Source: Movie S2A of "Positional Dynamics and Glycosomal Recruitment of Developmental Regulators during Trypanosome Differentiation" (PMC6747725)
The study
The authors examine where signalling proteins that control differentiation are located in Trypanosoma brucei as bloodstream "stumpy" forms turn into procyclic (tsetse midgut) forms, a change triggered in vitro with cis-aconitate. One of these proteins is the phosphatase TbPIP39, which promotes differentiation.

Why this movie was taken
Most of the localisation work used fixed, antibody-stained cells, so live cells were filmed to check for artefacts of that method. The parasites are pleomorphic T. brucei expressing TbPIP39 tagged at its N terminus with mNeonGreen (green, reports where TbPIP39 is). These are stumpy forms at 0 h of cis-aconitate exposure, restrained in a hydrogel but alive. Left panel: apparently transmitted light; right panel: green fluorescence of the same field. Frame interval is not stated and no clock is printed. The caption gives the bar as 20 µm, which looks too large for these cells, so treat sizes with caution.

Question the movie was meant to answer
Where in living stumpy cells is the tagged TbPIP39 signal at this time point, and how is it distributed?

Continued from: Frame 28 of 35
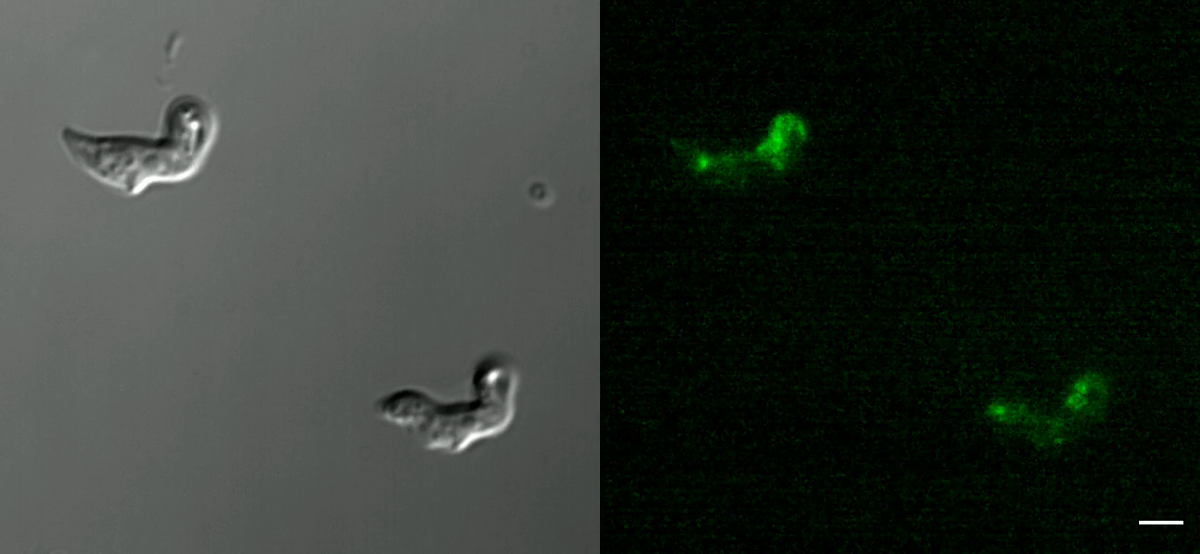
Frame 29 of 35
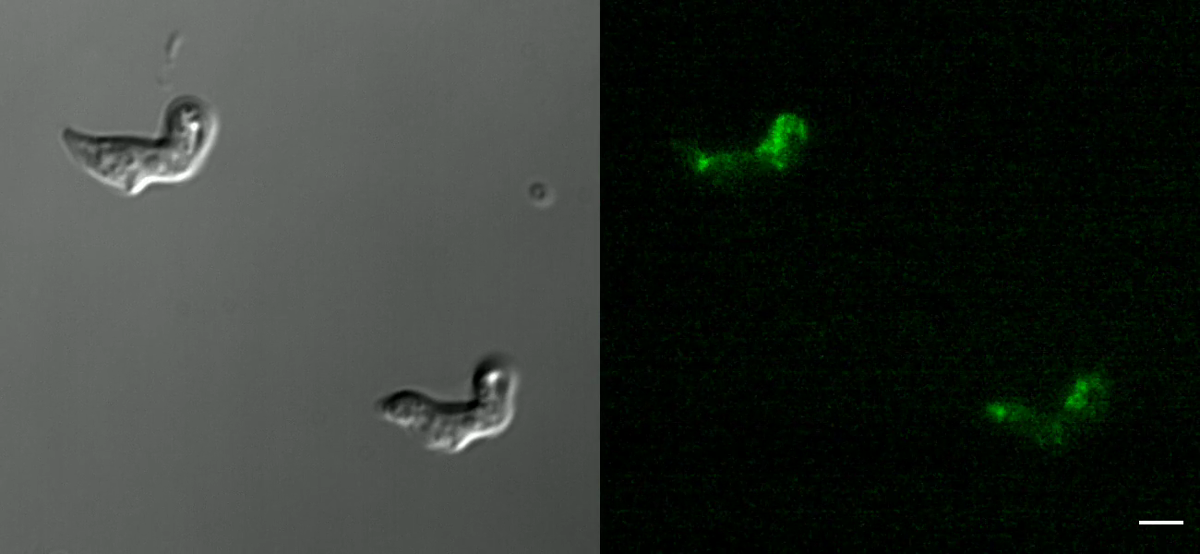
Neither parasite moved TbPIP39 between its two ends over this single step, and both bodies lay almost motionless against the gel. The posterior focus stays compact and set inside the tip in each cell, as expected of a stable site, though so short a quiet interval is a weak test.

In the lower cell, the paired anterior lobes persist along the inner side of the curl. The farther one dims slightly, so the two are closer to equal, but the dip between them remains and they do not fuse. Their survival makes pure noise unlikely. Two overlapping parts of the coiled anterior, or one uneven pool drifting slightly in focus, would explain a small change in balance more simply than separate vesicles or glycosomes moving. The weak body signal shifts only within the flicker. The upper cell's bend and curl remain one continuous anterior pool.

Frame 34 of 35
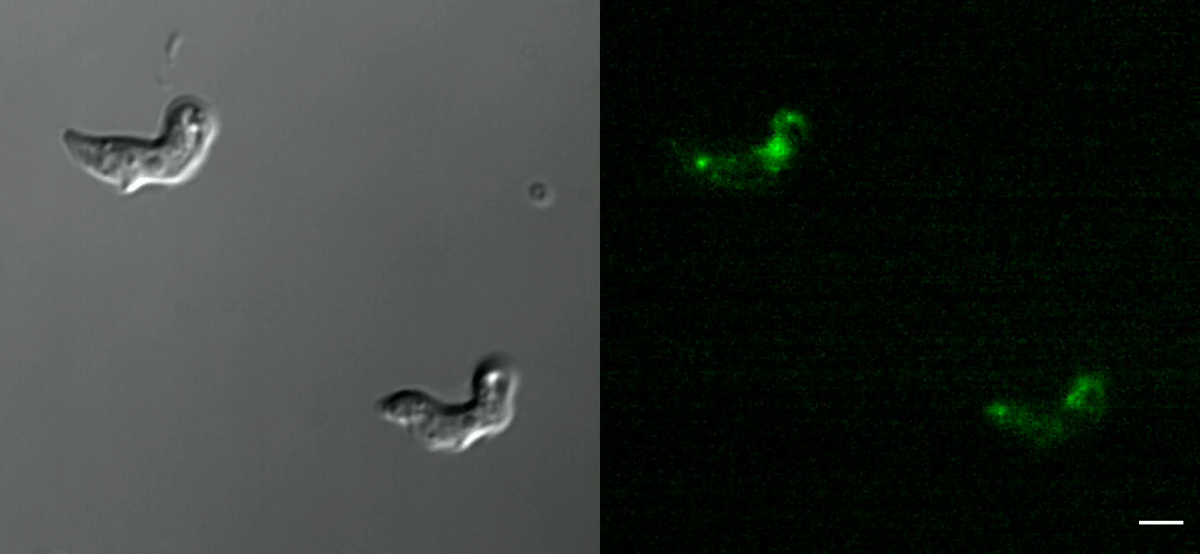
The upper parasite rolls or shifts slightly in focus, and its anterior TbPIP39 signal again resolves into a dense core at the bend and a thin hook along the curl. The change builds gradually: the continuous band thins on one side, a dim centre opens and a small spot stays bright near the top of the hook. The step on the convex edge creeps further toward the posterior and rounded structures sharpen in the mid-body, so a new posture or focal plane explains this better than protein flowing from curl to bend.

The same core-and-hook pattern appeared earlier, so the core may be a distinct TbPIP39 concentration, though overlap at the fold remains possible.

In the lower cell the outer arm of the arch strengthens a little around its dim centre, while the paired lobes on the inner side persist, the one nearer the mid-body again the brighter. The arch therefore adds to the pair rather than replacing it. A coiled anterior carrying uneven signal would give both; separate vesicles or clustered glycosomes inside it are not excluded. Both posterior foci stay in place, and the upper one looks rounder, consistent with a stable site probably near the flagellar pocket.

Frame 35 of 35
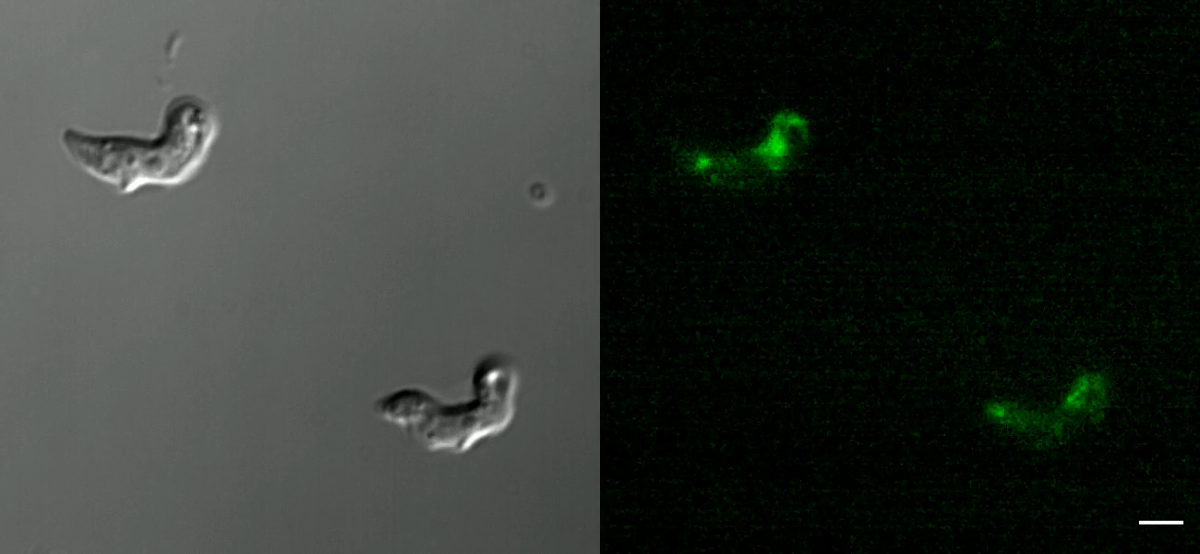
Neither parasite redistributed TbPIP39 over this last step, and their bodies lay almost still. The posterior focus remains compact and set inside the tip in both cells. In the upper cell, the core at the bend joins the hook through a brighter band, but the whole cell is also slightly brighter in this frame, so this is no more than flicker.

Across the movie, living stumpy cells keep TbPIP39 in a persistent focus near the presumed posterior, with a broader anterior enrichment and weak body signal. The focus is therefore not created by fixation. It dims by about a fifth from beginning to end as both whole cells dim by about a sixth, which is most simply bleaching rather than release of protein, since the anterior pools do not brighten in return. The site is probably near the flagellar pocket, but no marker confirms this. My term "anchored" went too far: a stable focus could also exchange molecules with the cytosol, which only photobleaching would reveal. The anterior pool's structure, and any contribution from autofluorescence or folding, remain unresolved.

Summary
Stumpy trypanosomes are arrested and ready for the tsetse fly. Earlier work shows that TbPTP1 restrains TbPIP39 until citrate or cis-aconitate relieves the block (PMC3798605). Here, at 0 h, two living cells keep tagged TbPIP39 in a polarised pattern: a compact focus set in from the presumed posterior tip (about a third of the straight-line length in the upper cell, a sixth in the lower), a broader anterior enrichment, and weak body signal. The frame interval is unknown, so timing is by frame only. Each folded cell spans about 3.5 scale bars, so a 20 µm bar is implausible; 5 µm would fit.

Both bodies flex or roll against the gel. In the upper cell a step on the convex edge sits near the bend until frame 9, travels toward the posterior by 17, and is replaced near the bend at 17–18 by a second that travels the same way and slows by 26. The lower cell's step swings back and forth roughly every ten frames, with a sliver sliding toward the posterior at 10–13. The posterior foci persist throughout; the upper one drifts anteriorly by about a third to a half of its width. Foci dim by about a fifth and whole cells by a sixth, probably bleaching.

The anterior signal keeps its location but changes shape. In the upper cell it goes from S-shaped curl (1–9) to hook (11–15), fuller band (16–19), core and hook (21), band (26–31), then core and hook (34). In the lower cell two inner lobes recur through most of the movie, while an outer arm appears (9–14, 20–25), fades (16–18, 28–29) and partly returns (34–35). Tilt or focus explains most of this. No transfer between ends is seen, and no differentiation.

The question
The movie answers this partly. In both living cells, TbPIP39 is concentrated in a stable, compact focus toward the presumed posterior, with a second, broader enrichment around the anterior bend and curl, and weak, uneven signal between them. Frames 1, 9, 16, 28 and 35 all show this, so fixation is not needed to produce the focus. Its position fits the flagellar pocket region, and in the study's reconstruction of a fixed cell 30 min after cis-aconitate the main TbPIP39 mass lies at the pocket beside the kinetoplast. Here cell polarity is inferred from shape, and no pocket, flagellum or glycosome marker is shown. Folding and autofluorescence may contribute to the anterior signal. Only two cells are shown, and this movie cannot test what happens after cis-aconitate.

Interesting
1. The anterior TbPIP39 enrichment persists through every posture and is two to three times as bright as the wider mid-body. It could be a second pool, such as clustered glycosomes, or overlap in a coiled end. In the fixed 30 min cell, anterior TbPIP39 coincides with a glycosomal marker, and a live 2 h cell shows a signal away from the focus too, which favours a real pool, though neither is a 0 h control. Confidence is moderate that the signal is real, low on its identity. Test: z-stacks of straightened cells with glycosomal and flagellar markers, plus untagged parents.

2. The posterior focus does not spread while the body flexes. TbPIP39 may bind a local structure or exchange rapidly with the cytosol. Confidence is high in its persistence, low on mechanism. Test: photobleach the focus, and co-image flagellar pocket, basal body and kinetoplast markers.

3. In the upper cell, two successive steps travel along the convex edge from the bend toward the posterior (frames 9–17 and 18–26). Normal trypanosome flagellar waves run tip to base (PMC4752354), so these may be slow waves of a restrained flagellum, or rolling that exposes different folds. No TbPIP39 moves with them. Confidence is high in the direction, low on the cause. Test: faster imaging with a labelled flagellum and a known frame interval, comparing motile cells with beat-defective mutants.

